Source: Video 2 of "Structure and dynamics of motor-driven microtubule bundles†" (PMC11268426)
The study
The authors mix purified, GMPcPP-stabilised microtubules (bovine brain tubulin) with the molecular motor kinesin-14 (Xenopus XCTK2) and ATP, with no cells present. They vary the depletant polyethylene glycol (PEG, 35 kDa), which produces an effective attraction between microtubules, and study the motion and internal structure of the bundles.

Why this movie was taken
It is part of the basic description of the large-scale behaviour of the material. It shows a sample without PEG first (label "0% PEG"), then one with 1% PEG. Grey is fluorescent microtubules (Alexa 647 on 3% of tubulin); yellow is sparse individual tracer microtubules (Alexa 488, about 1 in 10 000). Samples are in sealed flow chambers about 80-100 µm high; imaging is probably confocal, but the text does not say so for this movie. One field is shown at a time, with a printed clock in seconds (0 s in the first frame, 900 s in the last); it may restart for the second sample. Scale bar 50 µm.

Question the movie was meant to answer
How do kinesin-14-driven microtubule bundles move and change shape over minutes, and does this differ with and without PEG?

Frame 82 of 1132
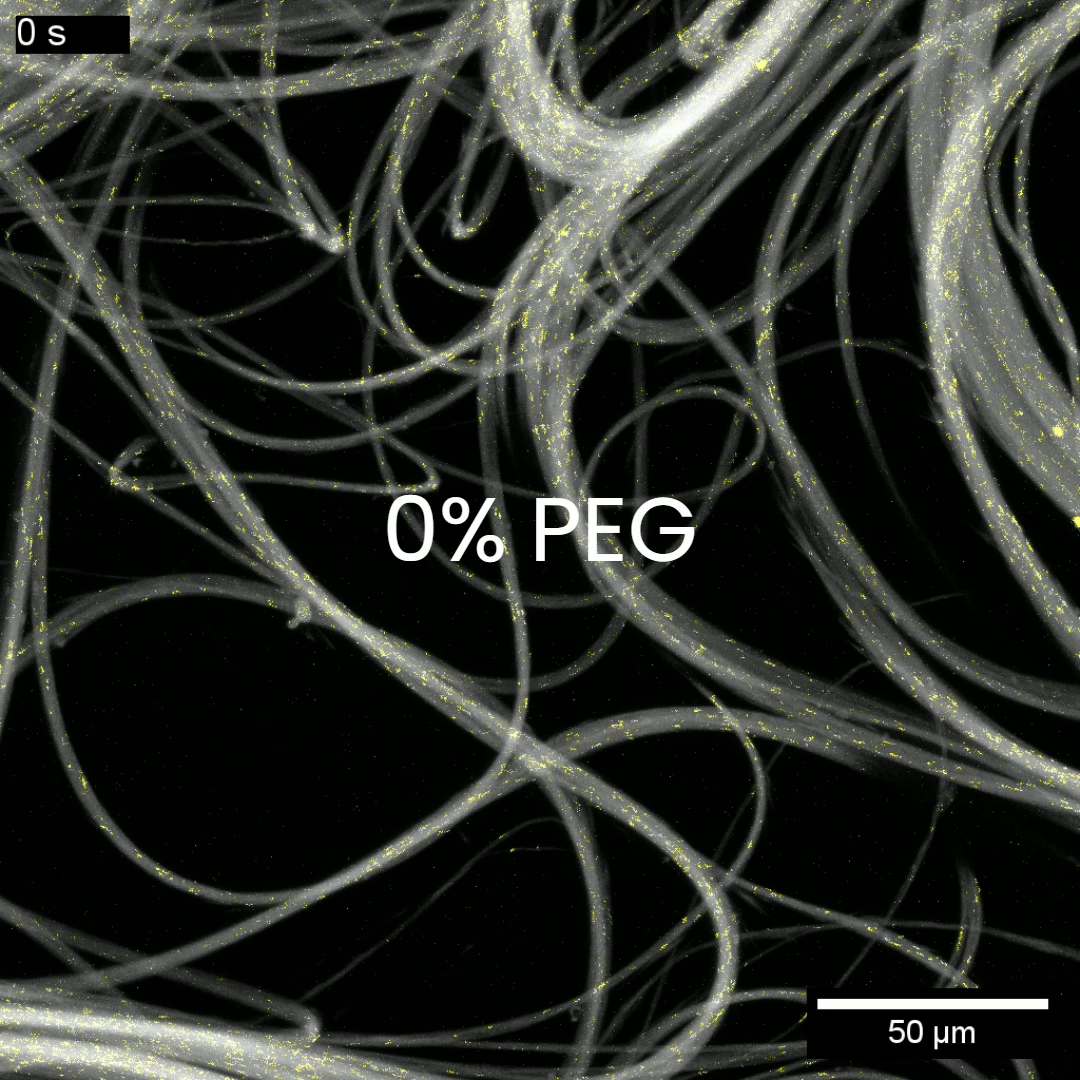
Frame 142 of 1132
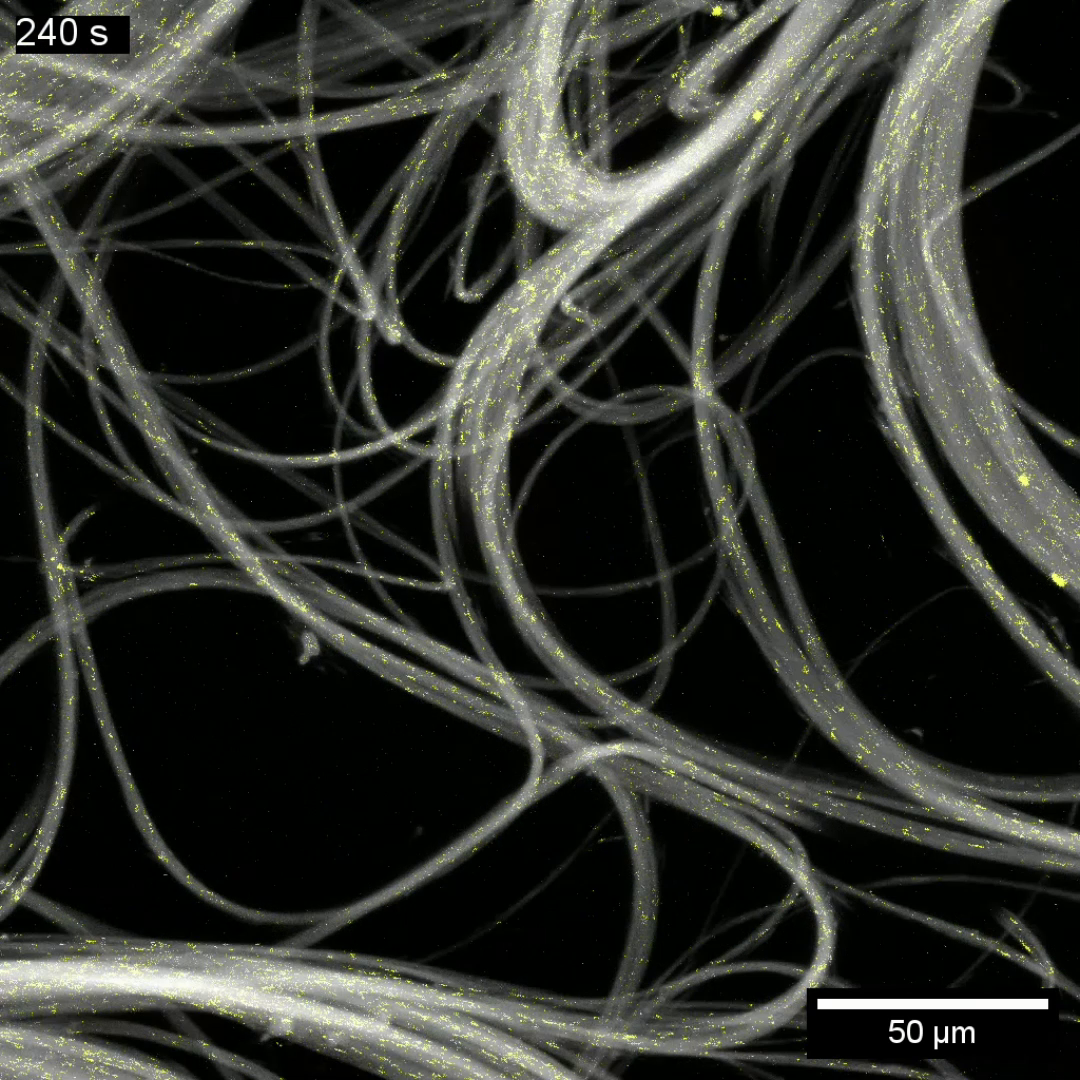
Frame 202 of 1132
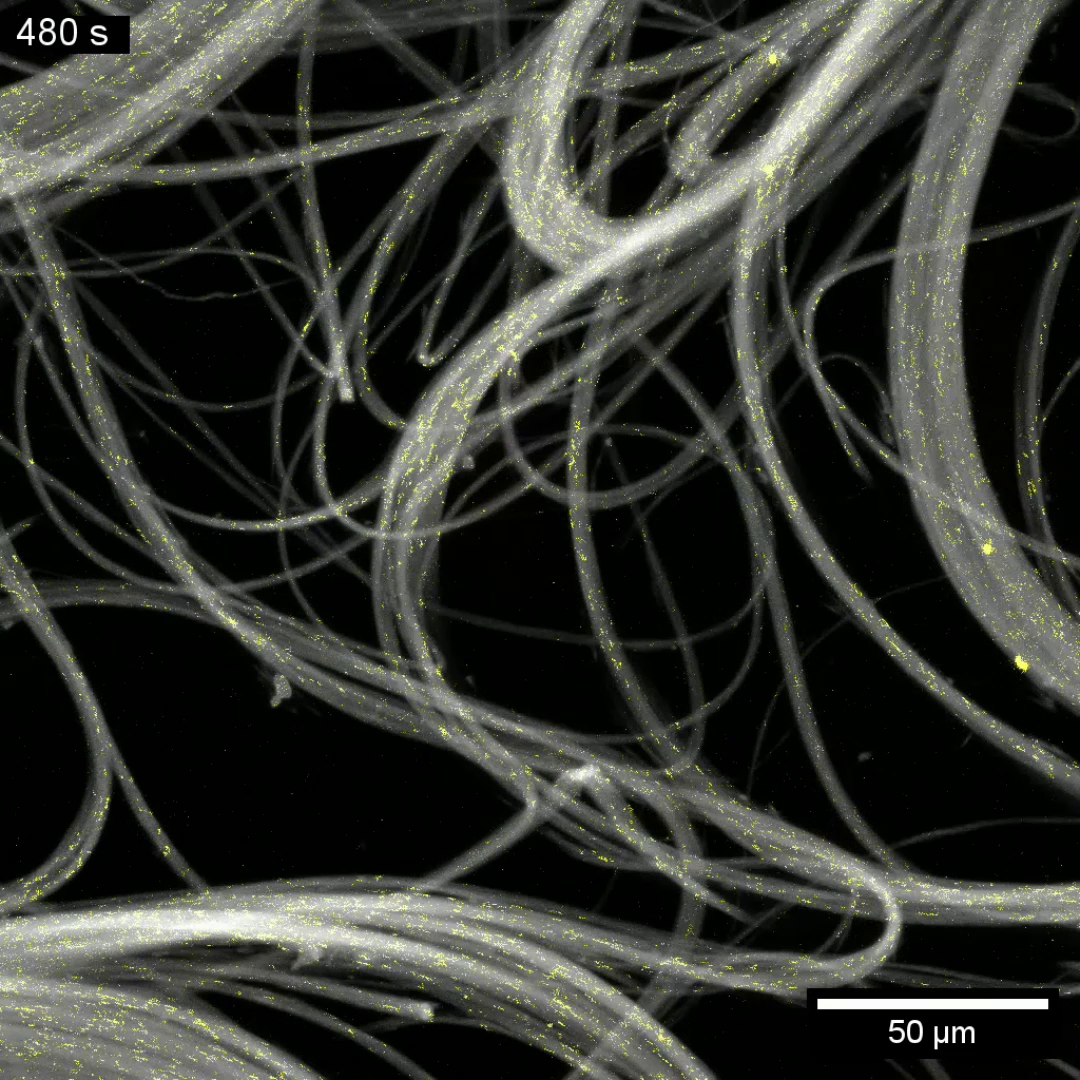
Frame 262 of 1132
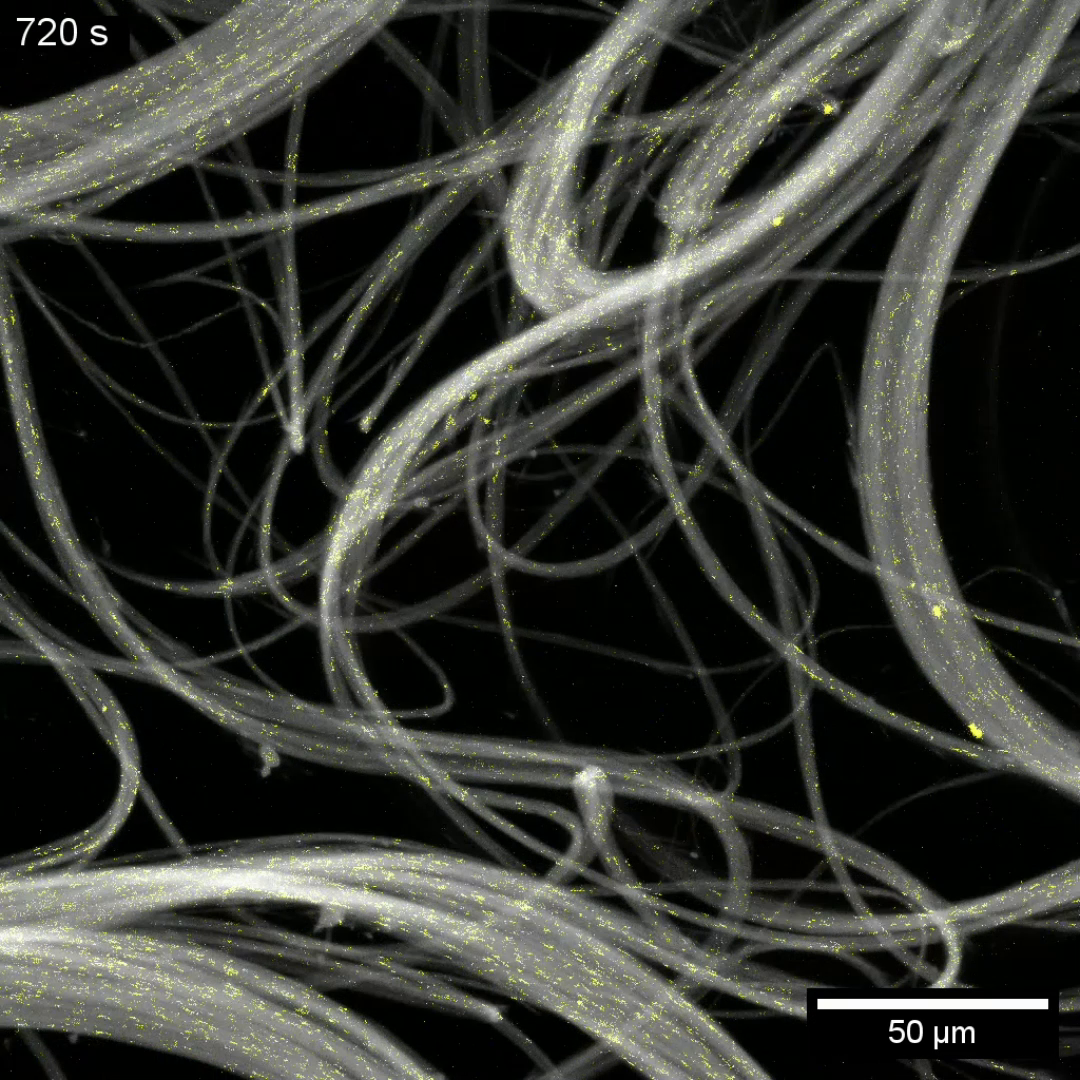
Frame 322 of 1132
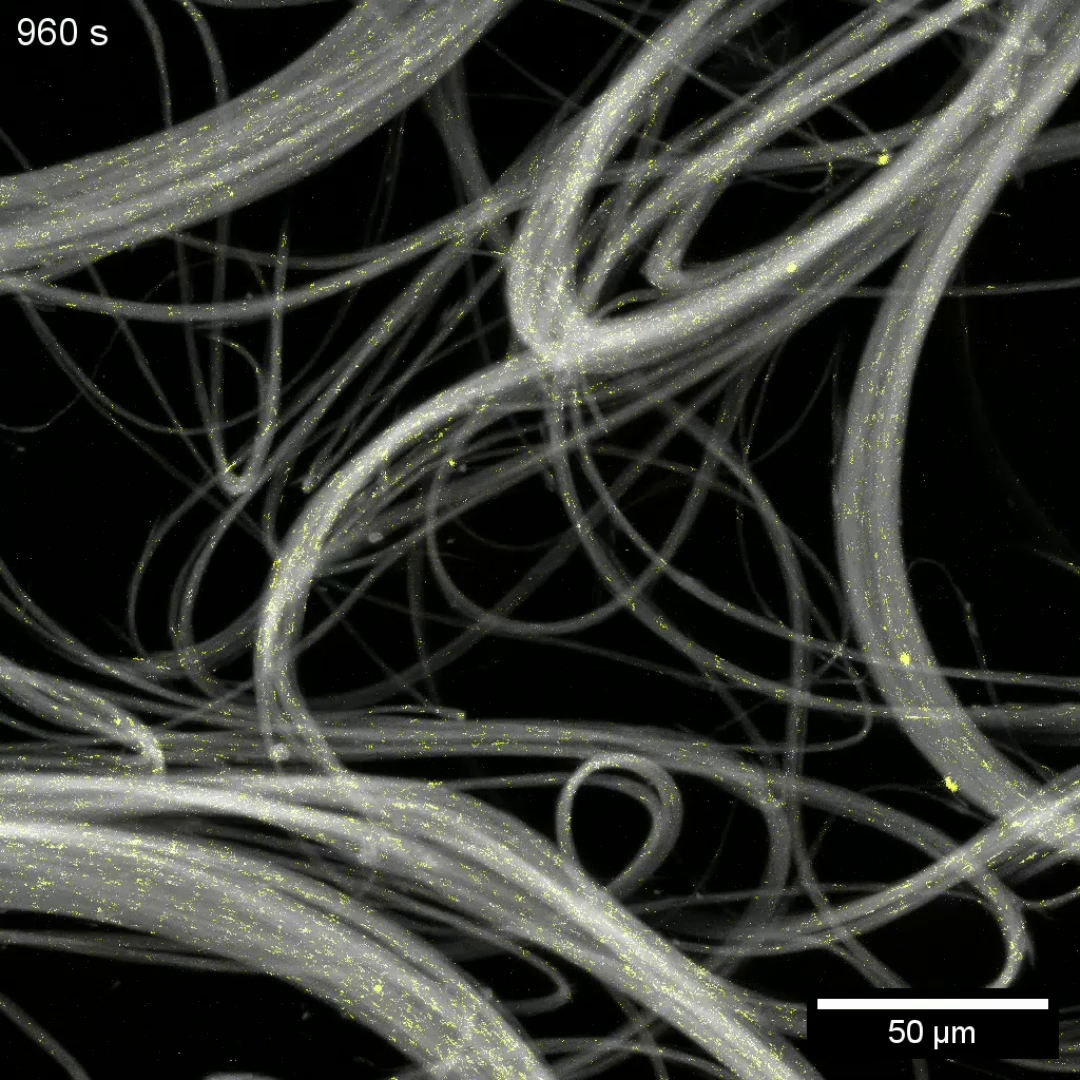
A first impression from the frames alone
Wide tracer-rich bands taper into narrow bright necks, as twisted flat ribbons would. The cable at the S-bend fans wide in its curve, narrows into a bright neck and widens again, and a neck persists for tens of minutes while its position shifts. The wide side cable changes from a broad band to a narrow bright strip by about 1800-2040 s, and the lower cable becomes narrower and brighter. A ribbon seen face-on and then edge-on would look dim and wide, then bright and narrow, without moving material. This would also explain why the lower cable brightens while stretching, when stretching alone should leave less tubulin per length. Some kinesin-14 motors are known to step off-axis and wind antiparallel filaments around each other, so motor torque could add a chiral twist; whether XCTK2 does so in bundles is a guess. Simple lateral pinching by crosslinking would also make necks.

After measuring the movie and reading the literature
One flat microtubule cable seems to roll edge-on
In the PEG-free sample, one of the two thick motor-driven microtubule cables that could be followed seems to be a flat band rolling towards its edge over about 20 minutes, because both specks stuck to it travel from mid-width to its rim as it narrows and brightens; no depth data exist to prove this, and whether motors twist it is untested.

The direct test of a ribbon, its cross-section in depth, cannot be run on this projected movie, and the one test for a half-twist came out against it. What follows is narrower than the first reader's claim.

The cables do change from broad and dim to narrow and bright, and bright necks do form. The file repeats each image about 30 times, so there are some 22 time points, 120 s apart, without saturation. The side cable shrinks from about 15 to 5 um, then the region upstream opens again, leaving a neck 4-5 um wide between parts about 10 um wide. The neck is 1.3-1.5 times brighter, but its summed brightness is only 0.6-0.7 of the wide part. Faint crossings do not add up, so brightness cannot separate a ribbon from a pinch.

Specks stuck to the cables are better evidence. On the lower cable two clumps move apart from 55 to 99 um: it extends 1.8-fold. Both also cross its width to the same rim: one from 0.50 to 1.12, rising at each of eleven time points, the other from 0.56 to 0.90 and then back to 0.81. Uniform thinning would leave them 7.5 and 5.3 um from the rim; they end at -0.9 and 1.1 um. So 1 of 2 cables with trackable clumps looks like a flat band rolling towards edge-on. On the other, the clump measured stays at about 0.4 of the width, but it sits on the wide part, not in the neck. Splitting or sideways compaction of sub-bundles is the main rival for the lower cable: a dim flap remains beside the bright strip, and the late fall in measured width partly reflects a threshold that drops this flap.

Rolling is not twisting. At the side neck a half-twist should mirror the cross-profile; in 4 of 4 frames it matches better unmirrored, although asymmetry is weak and overlaps intrude. Reopening there may be an orientation change or thicker material arriving. Kinesin-14 Ncd winds microtubule pairs right-handedly, but nothing here tests XCTK2 torque, and bending a flat band could roll it passively.

The source paper measures extension and narrowing of projected width and marks both on this side cable in Fig. 1B. I found no mention of cross-section shape, roll or twist in the text read, Fig. 5 or the supplement. If rolling is real, projected width need not be true thickness; how often is unknown. The other movies and the 1% PEG field cannot test it. The original z-data, if kept, would.

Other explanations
1. Stretch-thinning alone (about 10% for the lower cable). For: real extension of 1.80 times. Against: predicts rim distances of 7.5 and 5.3 um; observed -0.9 and 1.1 um. Isotropic thinning is an assumption, but no thinning at constant fraction puts L1 outside the rim.
2. Lateral pinching by crosslinkers. For: narrow bright necks and unmirrored profiles in 4 of 4 frames. About 35% for the side neck; about 5-10% for the lower cable, where clumps leave mid-width.
3. Sub-bundles splitting, peeling or sliding sideways, with the lower half compacting and the upper half left as the flap (about 20% for the lower cable). For: seams and a persistent dim flap. Against: smooth motion of both clumps to one rim.
4. Projection or display effect. Faint crossings look closer to the brighter bundle than to the sum (58 v 62/43 and 46/33; 117 v 44 and 112); a thick crossing is in between (about 185 v about 150 and 90). It weakens the brightness argument but does not move clumps.
5. Clumps drifting over the cable surface: possible; two clumps going the same way make it less likely. Untested.
6. For the side cable, thicker material arriving from upstream: untested.

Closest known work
Nearest opened: PMC11268426 (source): same movie, extension plus narrowing measured. What is left as new: in one cable, clumps cross the width to the rim, so part of the narrowing seems to be a change of viewing angle.
PMC7244531 (opened by passages): Drosophila kinesin-14 Ncd drives right-handed helical motion of antiparallel microtubule pairs, pitch 0.5-3 um, with torque enough to twist and coil them. Same motor family; differs in motor (Ncd, not XCTK2), scale (pairs v 10-20 um cables) and known handedness.
PMC9835929 (opened by passages): kinesin-4 mixtures form flat bilayers; flat active structures exist, but with filaments normal to the sheet; no rolling cable in the passages seen.
PMC10987665 (search abstract only): kinesin-5 helical motion of microtubule pairs.
PMC6120957, PMC9235856 (search abstracts only): left-handed twisted bundles in spindles.
Searches for wrinkled active sheets and ribbon-like bundles gave no match in the open set; work outside it was not checked.

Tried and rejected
Integrated-grey conservation as a test of rotation: rejected, the projection is not additive. Single tracers through the neck: too sparse in time (120 s) and blurred by compression. Handedness: no depth information. S-bend neck: overlapped. Mirror-profile test for a half-twist: came out against it in 4 of 4 frames, but weak. Thresholded width of the lower cable as main evidence: replaced by rim distance, because the threshold cuts off the flap late. 1% PEG clump as a control: in a gap between merging strands, not interpretable.

